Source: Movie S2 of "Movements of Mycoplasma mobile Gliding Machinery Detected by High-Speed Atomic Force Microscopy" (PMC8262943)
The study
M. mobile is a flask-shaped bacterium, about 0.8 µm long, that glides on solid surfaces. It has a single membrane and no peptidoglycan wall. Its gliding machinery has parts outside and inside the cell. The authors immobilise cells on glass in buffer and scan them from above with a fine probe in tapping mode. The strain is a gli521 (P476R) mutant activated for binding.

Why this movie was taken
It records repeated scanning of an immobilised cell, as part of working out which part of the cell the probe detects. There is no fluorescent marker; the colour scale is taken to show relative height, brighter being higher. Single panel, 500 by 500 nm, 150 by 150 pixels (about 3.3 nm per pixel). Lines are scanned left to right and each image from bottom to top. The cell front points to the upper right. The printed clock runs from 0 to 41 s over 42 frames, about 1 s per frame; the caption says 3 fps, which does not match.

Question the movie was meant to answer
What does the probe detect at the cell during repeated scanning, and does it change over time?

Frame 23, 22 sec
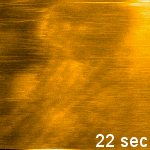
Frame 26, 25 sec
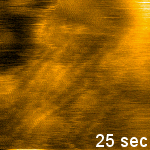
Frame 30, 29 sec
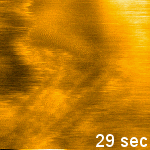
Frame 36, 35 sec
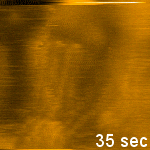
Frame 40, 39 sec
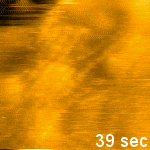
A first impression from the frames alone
The low relief has a bell-and-tentacles layout like the internal jellyfish structure. Seen: a smooth rounded area lies at the front, edged by a dark crescent. A row of knobs marks its rear border and several ridges run rearward from there along the cell axis. The arrangement survives drift, scan stretch at 35 s and changes in contact. Known: earlier work describes an internal structure in M. mobile with a bell at the front and chains trailing behind. Inference: the probe may be reading most of that structure in one wet, unfixed cell rather than isolated chains. Folded membrane draped over a stiff core could look similar.

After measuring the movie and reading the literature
Torn-open bacterium shows its jellyfish-shaped inner skeleton
In one cell whose roof the authors say came off by chance, the probe repeatedly traced a front rise and lengthwise ridges that resemble the known jellyfish-shaped inner structure, as the authors themselves reported.

The strongest identity tests (mutants, labels, tomogram overlay, a second opened cell) cannot be run on these movies, and the particle-pitch test found no peak. Everything below concerns one cell.

Mycoplasma mobile has an internal motor shaped like a jellyfish: a bell in front and about 28 chains behind. The first reader saw that layout in the late frames. A stable relief is there. A template made from 23-26 s matched all 16 other late frames better than its flipped copies, though by only 0.04 in frame 34. Averages from three periods match at 0.78 and 0.84. A dark trough lies on both sides of the front rise in 15 of 20 frames, which argues against a one-sided feedback shadow; five frames lack one side. Ridges lie at 42-48 degrees in 8 of 13 frames, close to the intact cell edge at 42 degrees; the other five and two of three averages gave other angles.

The knob row is weaker. Three knobs return to the same places in the averages, but in single scans they exceed the 95th percentile of random triplets in only 8 of 16 frames, two of which are crossed by a bright switch line. The observation is therefore confirmed for relief, trough and ridges, and only partly for knobs.

The best explanation is the authors' own. They report that the upper membrane came off by chance and that the exposed interior resembled the jellyfish-like structure, and they show it in Fig. S1C. Their 239 nm drop places it on the lower membrane, and their 31.8 nm pitch agrees with tomography at 32 nm. So the probe read an opened cell, not one seen through its roof. The glass was glutaraldehyde-treated, so 'unfixed' needs care.

Which part is which remains inferred. Ridges are probably chains. The rise, about 190 nm wide, may be the bell, but its front is cropped and the knob row is oblique to the axis. Folded membrane is a serious rival: in frames 41-42 a high left rim returns at one scan line while the right hardly changes, so some of the outline depends on contact. What caused the tear is untested.

The other movies cannot test the full layout (0 of 5); four show particle rows on roofed cells and one is too coarse.

The result is in the source paper and agrees with earlier electron microscopy. What is left is the naming of rise, crescent and knobs and a persistence count. Interest is low.

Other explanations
1. Folded or collapsed membrane over a stiff core, mixed with chains: about 35% for the rise and rim. For: in frames 41-42 (2 of 2 measured) a high left rim returns at one line and the left reading changes between 63-70 and 282-288 while the right hardly changes. Against: it does not itself predict axis-aligned ridges or the authors' pitch. Not excluded by any test here.
2. Probe pushing through a largely intact roof: about 15%. For: high strips recur late. Against: on the right the low layer continues across the switch line in frames 41-42, and the authors' drop is about the cell height.
3. Scan or feedback artefact for the crescent: about 5-10%. For: troughs are missing on one side in 5 of 20 frames. Against: on both sides of the rise in 15 of 20, and moving with the sample.
4. Surface leg proteins: below 5%. The authors still see particles after proteinase K.

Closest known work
Nearest: PMC8262943 (source, opened): same movie, same conclusion; left over is only the separate naming of rise, crescent and knobs, with a persistence check. PMC6935860 (opened by passages): cryotomography and stained jellyfish-like structure with bell and 28 chains; same layout, frozen or detergent-treated. PMC8406192 (opened by passages): chains connect to the bell; HS-AFM of isolated particles only. PMC11864180, PMC7052211 (opened by passages): motor structure and localisation; the passages read show no whole-structure AFM. PMC4895337 (abstract only): AFM of unroofed animal cells. Nakane and Miyata 2007: seen only as a citation, not opened.

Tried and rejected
Structure-tensor angles were dominated by scan noise (intact frames about 2-3 deg with coherence 0.7-0.95; low-layer frames 10-26 deg), so a row-corrected line projection was used, which still failed in averages B and C. Autocorrelation for pitch gave no reliable peak. The ridge-peak list in a check is binning noise and unused. A per-line global offset was rejected, as left and right change differently. The knob test against random triplets came out mixed and lowered the claim.

